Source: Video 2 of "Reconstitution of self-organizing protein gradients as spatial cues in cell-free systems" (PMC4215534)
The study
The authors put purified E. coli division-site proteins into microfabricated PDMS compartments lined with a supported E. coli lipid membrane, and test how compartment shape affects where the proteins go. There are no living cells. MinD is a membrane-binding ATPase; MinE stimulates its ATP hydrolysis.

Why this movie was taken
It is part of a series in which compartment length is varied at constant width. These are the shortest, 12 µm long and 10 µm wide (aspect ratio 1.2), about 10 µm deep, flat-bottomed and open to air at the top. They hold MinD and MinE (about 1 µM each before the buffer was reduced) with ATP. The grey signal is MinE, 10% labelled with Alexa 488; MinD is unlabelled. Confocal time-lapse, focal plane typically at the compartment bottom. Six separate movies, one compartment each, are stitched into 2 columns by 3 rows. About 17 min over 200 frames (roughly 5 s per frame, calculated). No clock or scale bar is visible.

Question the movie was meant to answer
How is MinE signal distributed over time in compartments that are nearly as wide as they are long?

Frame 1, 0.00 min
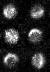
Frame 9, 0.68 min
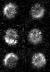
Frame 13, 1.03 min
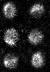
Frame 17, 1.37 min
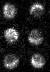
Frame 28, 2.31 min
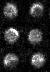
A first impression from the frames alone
Single-wall pulses keep the timing of an alternation half-cycle, as if the clock survives and only side selection is lost. Seen, using the collapse times in the notes: MinE crescents at right middle are lost near 0.65, 2.2, 4.0, 6.2, 8.4, 10.9, 13.5 and 16.4 min, so intervals grow from about 1.6 to 2.9 min. The first two intervals belong to upper-lower-upper alternation and the rest to same-wall pulses, yet the series lengthens without doubling. Side changes at upper right are about 1.6-3.0 min apart over the same movie time, so the pulse interval is close to a half-cycle. Inference: if a full opposite half-cycle were hidden out of focus, each pulse should return after about a full alternation period (3-6 min), unless the hidden mode is intrinsically faster. The result favours a mode in which MinD rebinding repeatedly restarts at one wall with conserved collapse timing.

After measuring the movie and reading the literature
One-wall Min pulses need no half-cycle clock
In one tiny dish, bacterial Min proteins stop swapping sides and instead light up a single wall every 2 to 3 minutes, a spacing that fits either half of a slow cycle or one whole faster cycle, and this movie cannot tell which for certain.

What cannot be tested comes first: this movie has MinE only and one focal plane, so where the second half of a pulse cycle goes, if there is one, is unknown. The two indirect tests I had for it, loss of focal-plane signal and a second crossing of the centre, came out against or empty.

The observation is sound. In the right-middle compartment, upper crescents are lost at 0.60, 3.95, 6.15, 8.33, 10.86, 13.53 and 16.43 min, with one lower crescent lost near 2.2 min, stable in 14 of 18 analysis settings. Later off-phases carry no lower crescent, and the MinE becomes uniform with total signal unchanged.

The interval matches upper-right half-cycles within 9%, and lower-left ones within 20%. But the reading depends on a full cycle having to take 3-6 min, and that holds in 2 of 6 tiles. Middle-left makes two-sided cycles of about 2.0-2.7 min after its own change. All 24 short compartments in Video 1 alternate on both sides, with full cycles of 1.4-2.4 min early and mostly 2.1-3.7 late; the paper plots about 87 s for this shape. A 2-3 min pulse is thus an ordinary full-cycle length.

Other measurements are mixed. For a full cycle of a changed mode: the same-wall period at right middle falls to 0.66, not 0.5, though only one earlier cycle exists; middle-left and lower-right also shorten, to 0.64-0.75 and 0.67. Against: upper left does not clearly shorten (0.81); the late crescent fills only 0.30-0.33 of the pulse, against 0.41 in Video 1; and crescent lifetime at right middle was already 1.03 min before the switch and stays 0.85-1.11, which a wall-bound process would give. A jump between intervals is no evidence, because alternating tiles jump as much.

I therefore put a full cycle of a changed mode at 0.65 and the half-cycle clock at 0.2. Sloping walls and an open top make a tilted axis possible; the nearest opened paper, PMC8175580, models vertical modes above about 5 µm. Pulsing between membrane and solution, known in droplets and liposomes, is as likely.

The source paper reports axis aberration and slowing, not one-wall pulses. What is new is one clear and one weak case, 2 of 6 chosen tiles, absent in 24 of 24 Video 1 compartments. The tiles are separate recordings about 12 pixels wide. The clock claim is not supported, and not excluded; z-stacks with labelled MinD would decide.

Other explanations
1. Conserved half-cycle with side selection lost (first reader). For: 0.93-1.09 match to UR halves in 5 of 5 intervals; unchanged crescent lifetime inside MR. Against: worse match to LL (0.80-1.13); own period ratio 0.66 rather than 0.5, though from one prior cycle and with slowing included the gap is smaller; crescent lifetime is not the UR/LL dwell; tiles are separate recordings, so equal movie time need not be equal age. Not excluded, about 0.2.

2. Membrane-to-solution pulsing with a favoured wall (counted within the 0.65 as a full cycle). For: uniform off-phase with total conserved; pulsing between membrane and cytosol is reported in droplets and liposomes. It resembles the first reader's same-wall rebinding without the half-cycle timer. Untested without MinD.

3. Tilted or vertical axis (also within the 0.65). For: sloping walls and open top. Against: no focal-plane loss, no second crossing. Untested without z.

4. Focus, drift or fixed optical tilt dimming the lower wall. Against: fixed outline, total within 4%, lower crescent resolved in the first cycle. About 0.1.

5. Missed in-plane lower crescents. Against: late dipole +0.02 against -0.29 for the real one, same measure. About 0.05.

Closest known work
Nearest: PMC8175580 (opened, passages): chambers 2-60 µm high; its model gives vertical membrane-to-membrane modes above about 5 µm, coexisting with lateral modes, and multistability. Same: depth permits non-lateral modes. Differs: wide, flat, two-membrane chambers. Left as new: one-wall pulses in a tapered open cup.
PMC4215534 (source, passages and figures opened): same movie; axis aberration and slowing only.
PMC6667215 (opened, passages): droplets go from pulsing to pole-to-pole to travelling waves; MR goes the other way, from alternation to pulses.
PMC6823393 (opened, passages): liposomes with pulsing, pole-to-pole and circling, and transitions; closed vesicles.
PMC9177070 (opened, passages): period depends on mode (standing 54 s, travelling 93 s). This runs against a simple carry-over, since our rotating tile LR has the shorter period.
PMC5217063 (opened, passages): oscillations, waves and spirals in 2.4 µm high chambers.
PMC1484588 (opened, passages): modelled round cells change direction, with the new zone preferring the side opposite the old one, unlike same-wall return.

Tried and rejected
Two centre brightenings per pulse as a sign of a hidden crossing: present in single traces, lost on phase averaging. A step in MR's intervals at the mode change as evidence against a continuous clock: withdrawn, since UR and LL halves step as much without a mode change. Crescent lifetime as evidence against conservation: weakened, since MR's own upper lifetime was already 1.03 min before the switch. A common one-third period drop: narrowed to 3 of 4 mode-changers, with an uneven ratio in ML. Matching Video 2 tiles to Video 1: best correlation 0.43, no identification. First Video 1 run failed on array size. Focal-plane total cannot settle vertical transport without the optical section. No simulation run. Searches for one-sided Min pulsing gave no exact match.

